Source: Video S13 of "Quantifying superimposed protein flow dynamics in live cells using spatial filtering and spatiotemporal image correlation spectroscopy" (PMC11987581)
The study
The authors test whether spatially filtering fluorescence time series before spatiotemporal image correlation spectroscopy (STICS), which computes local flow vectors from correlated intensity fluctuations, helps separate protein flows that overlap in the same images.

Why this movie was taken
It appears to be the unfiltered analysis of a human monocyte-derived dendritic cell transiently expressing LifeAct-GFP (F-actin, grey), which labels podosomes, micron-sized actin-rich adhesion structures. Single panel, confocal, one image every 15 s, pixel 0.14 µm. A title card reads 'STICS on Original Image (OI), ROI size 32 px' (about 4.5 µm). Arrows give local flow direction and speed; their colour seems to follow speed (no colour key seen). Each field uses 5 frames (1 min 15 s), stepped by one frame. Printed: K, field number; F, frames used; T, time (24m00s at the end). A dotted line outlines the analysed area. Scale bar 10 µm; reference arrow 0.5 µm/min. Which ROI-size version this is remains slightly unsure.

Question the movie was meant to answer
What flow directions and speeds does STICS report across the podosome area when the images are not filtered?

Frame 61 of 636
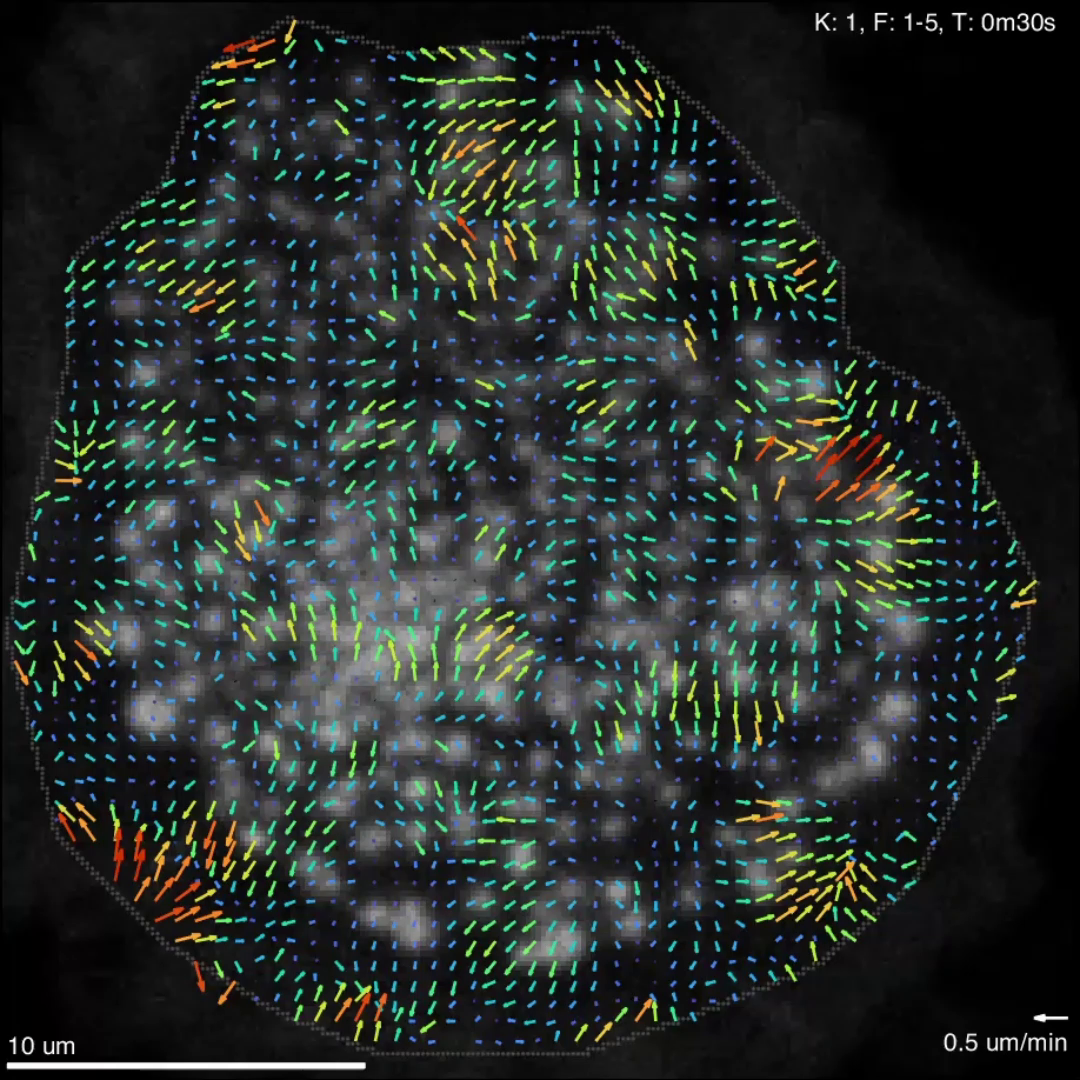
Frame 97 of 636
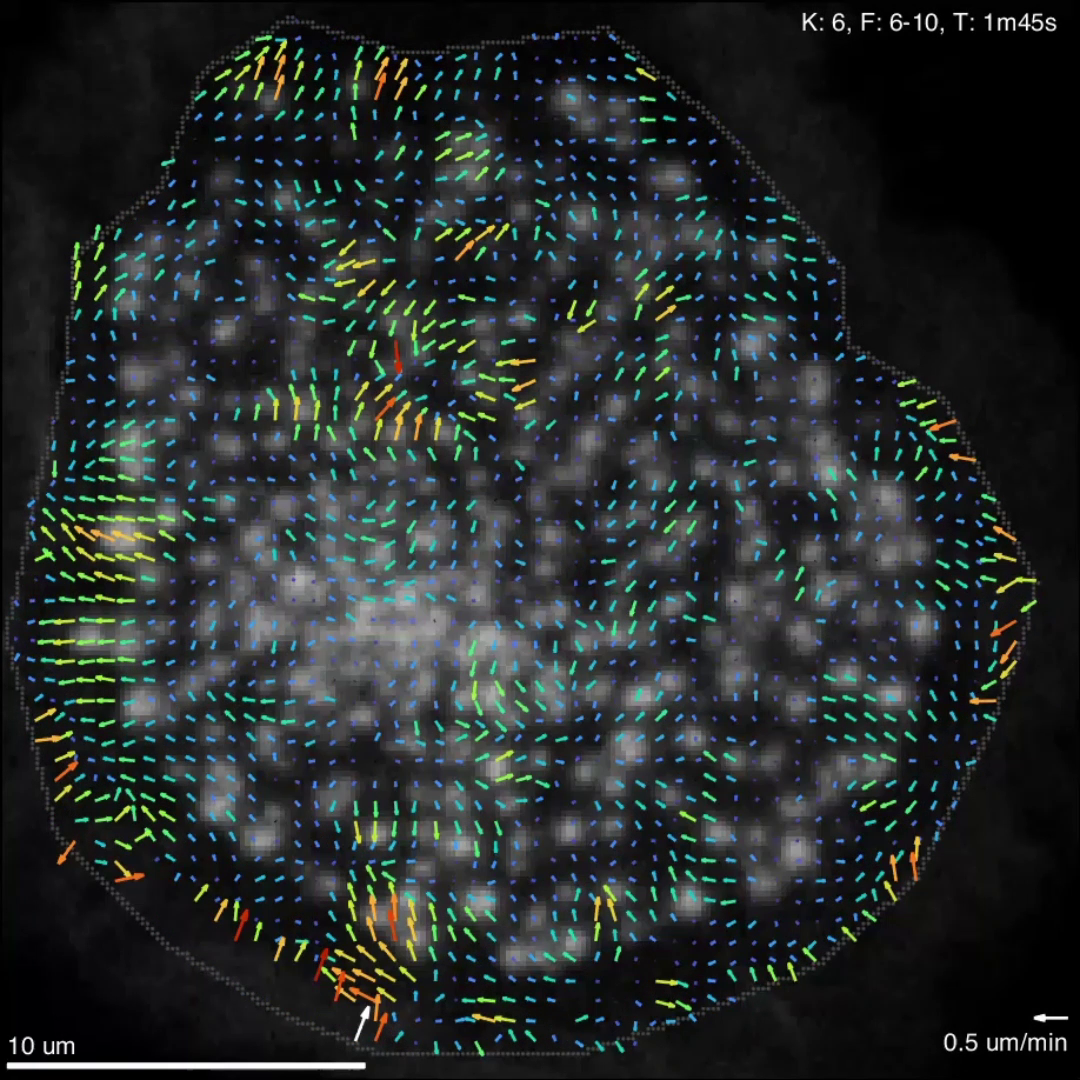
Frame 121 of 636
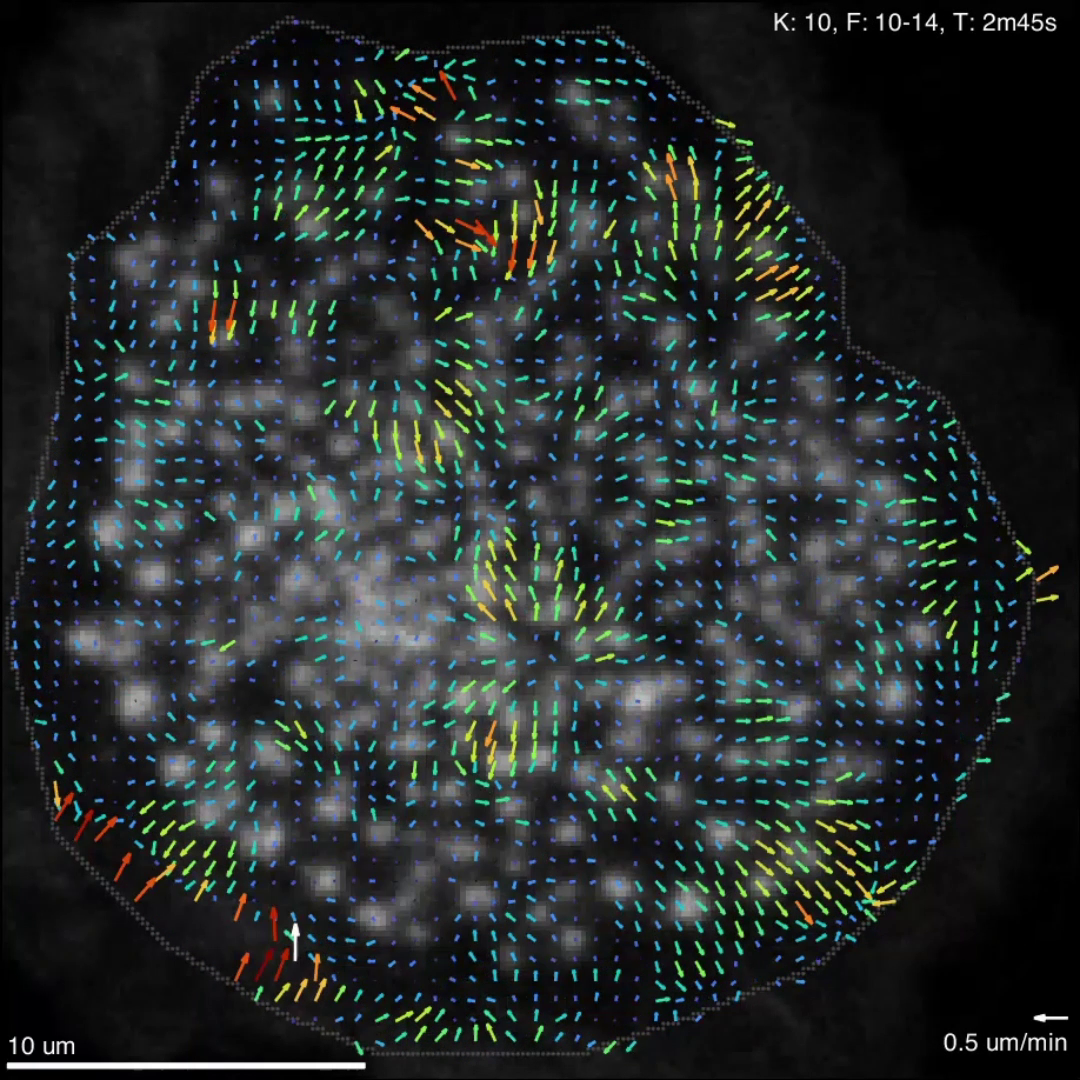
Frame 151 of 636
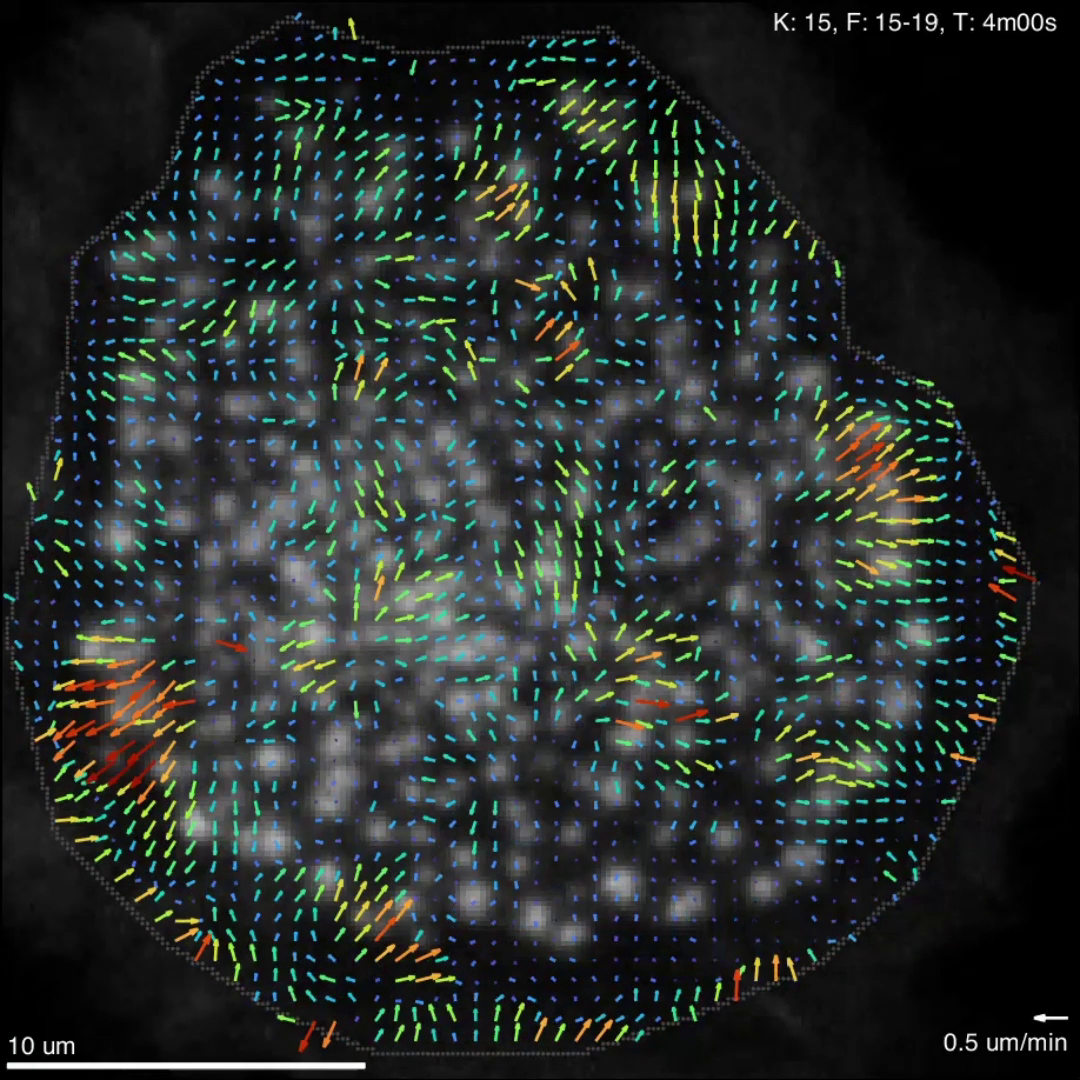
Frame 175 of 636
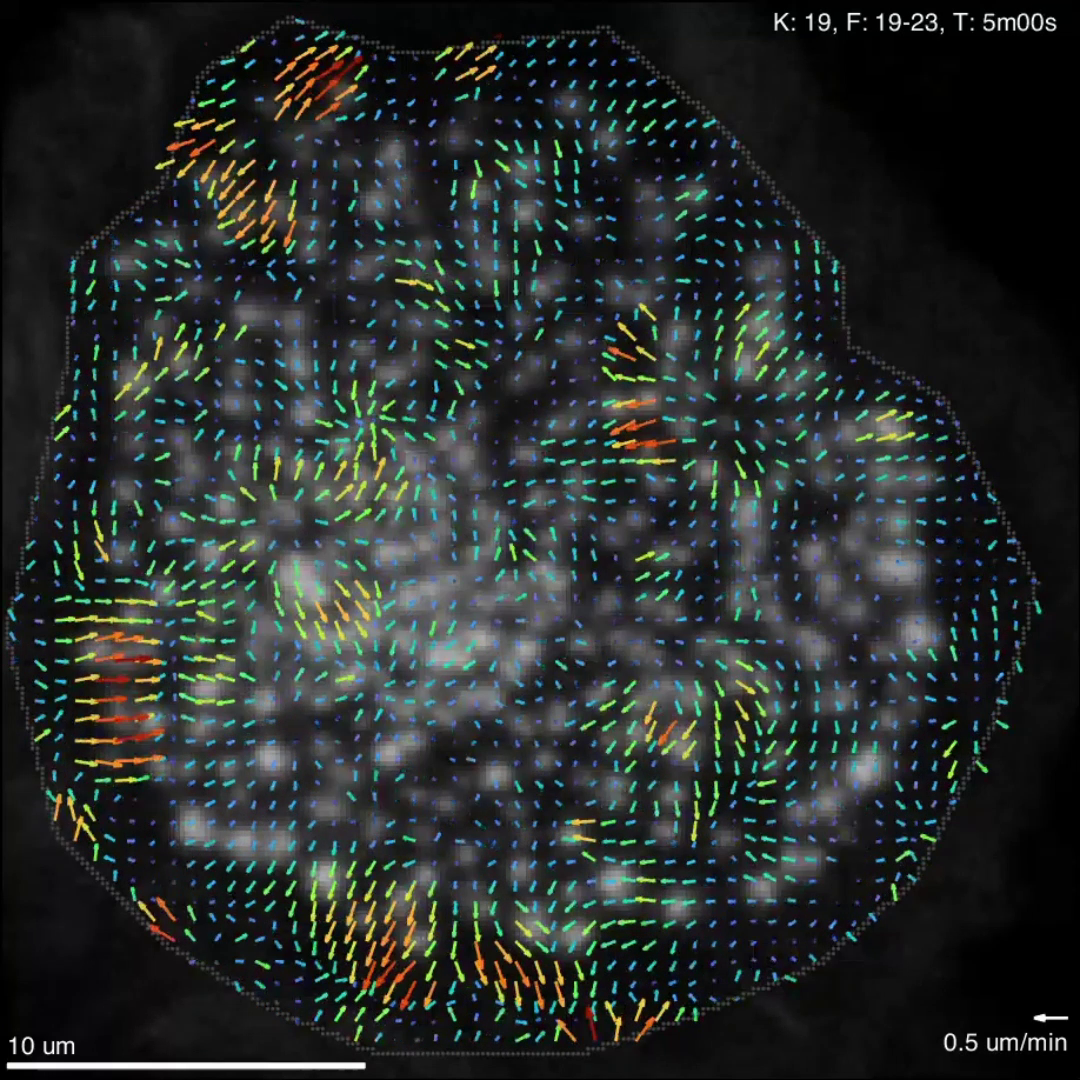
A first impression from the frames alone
Resolvable podosome cores move far more slowly than the vectors lying over them. Seen/measured earlier: tracked cores move along the fast vectors at about a fifth of the reported speed or less; for example, the lower-left cores hardly move beside vectors near 0.5 µm/min at frame 631. Inference: turnover could inflate the vectors. A more biological alternative is that dim actin between cores slides past nearly anchored cores, which would be a real two-speed system hidden in one signal. The exception is one bottom core that does move at about vector speed (frames 559-577), so the mismatch is not universal.

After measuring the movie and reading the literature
Fast arrows outrun the podosome cores beneath them
In one cell, the actin-rich adhesion dots under the fastest arrows move only about a third as fast as the arrows say, at least partly because neighbouring dots brightening and dimming in turn looks like flow, which is the confusion the source paper set out to fix.

Dendritic-cell podosomes are actin-rich adhesion dots that brighten and dim over minutes and shift only modestly. The first reader saw that dots under fast arrows barely move. I rebuilt the images beneath the arrows, read the arrows and tracked 7361 dots in one cell. As displayed, dots move along the arrows at about 0.04 um/min whether the arrow says 0.12 or 0.39 um/min; the tracker recovered imposed shifts. So the observation is there.

It is overstated. The displayed picture is the average of its five analysis frames, which can damp dot motion. In the arrow-free, unaveraged clip of the same cell (s013, six overlapping fields), dots under slow arrows move at nearly arrow speed (0.104 against 0.119 um/min, n=244) and under medium arrows at about three quarters of it (n=179). Only under fast arrows is there a clear gap, 0.090 against 0.314 um/min, n=37.

Why the gap? The test that would settle the more biological idea, actin sliding between anchored dots, could not be made to work: masking the dots left no coherent motion, but motion I added on purpose was also missed. That idea stays untested. What could be tested is brightness change. I re-implemented unfiltered STICS and split the clip into frozen dots with regional brightness change, and motion without it. Each gives arrows in the published direction, and together they add up to my full result. The brightness part grows with arrow speed, from 0.034 to 0.122 um/min, while the motion part stays at 0.07-0.10. Static dots with noise give almost nothing. So brightness passing between dots can supply about half of the excess in fast patches.

Several measurements limit this. Over all dots, published arrows follow the motion part better than the brightness part (r 0.64 against 0.51). In another sample of fast arrows the motion part was the larger (0.121 against 0.086). My STICS reproduces only 0.233 of the 0.314 um/min in the fast bin, so noise or method differences may make up the rest. Extending this to the whole movie is inference.

The bottom dot said to move at arrow speed shifts about 0.28 um/min, though it is an elongated spot.

The source paper gives the explanation: most unfiltered podosome vectors represent intensity fluctuations superimposed on small displacements, and Fig 5 separates them. A 2016 paper found with a core marker that core movements contribute only partially to the flow, and discussed radiating filaments. A 2023 model treats the flow as waves of core height. What is added is one ratio from one cell and a warning that the movie's background is time-averaged.

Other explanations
1) Dim actin sliding between anchored cores: untested. Masking cores removes 63% of the area and leaves no coherent motion (median cosine -0.01 and -0.16), but an added 0.2 um/min shift was recovered as about 0.01, so this null means nothing. About 8% as main cause.
2) Measurement artefact of the movie (frame averaging, arrow cover): lowers core speeds, but fast vectors still exceed cores in unaveraged, arrow-free frames. A contributor; about 5% as main cause.
3) Noise and selection of the largest vectors: binning by vector speed favours overestimates; own STICS gives 0.233 against published 0.314 in the fast bin, so this may account for part of the gap. Static noise alone gives almost no vector. About 10%.
4) Frame interval: the s013 label steps by 10 s while Methods says 15 s; if the true interval differed, cores and vectors would scale together and the ratio would not change.
5) Tracker missing fast or short-lived cores: unbiased for imposed shifts up to 0.5 um/min, but about 29% of cores had no complete track, so some loss is possible.

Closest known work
PMC11987581 (source, opened): same explanation, qualitative; no core-tracking ratio. 
PMC5062568 (Nat Commun 2016, opened in passages; nearest outside paper): same cell type and method. WASP, a core marker, gave low-velocity STICS vectors, and the authors conclude core movements contribute only partially to the F-actin patterns, pointing to polymerisation and radiating filaments. It differs in using marker and drug evidence and an immobile filter, and it already raises the reader's radiating-filament alternative. 
PMC10202956 (Nat Commun 2023, opened in passages): models the flow as waves of podosome core height coupled by actin diffusion, with STICS as wave-speed readout. 
PMC6858452 (abstract only): interpodosomal dorsal filaments crosslinked by myosin IIA. 
Left as new: only a number for the core-to-vector ratio in one cell and the note that the movie background is a 5-frame average.

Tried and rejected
STICS with a local peak fit gave right directions but speeds about 3-5 times below published; subtracting a time mean matched the arrows worse. A whole-ROI Gaussian fit on unaveraged frames came much closer. The same fit on the main movie's averaged images underestimated speed and was set aside; there too the intensity-only (0.072) and displacement-only (0.066) parts were similar for fast vectors. In a check published vectors regressed on intensity and displacement with weights 0.01 and 1.07, against my reading; that fit allowed outliers up to 2 um/min, and with |v|<0.8 at core sites the weights are 0.35 and 0.74, still favouring displacement. Core-masked STICS was rejected because its positive control failed. The first arrow parser crashed and was fixed.

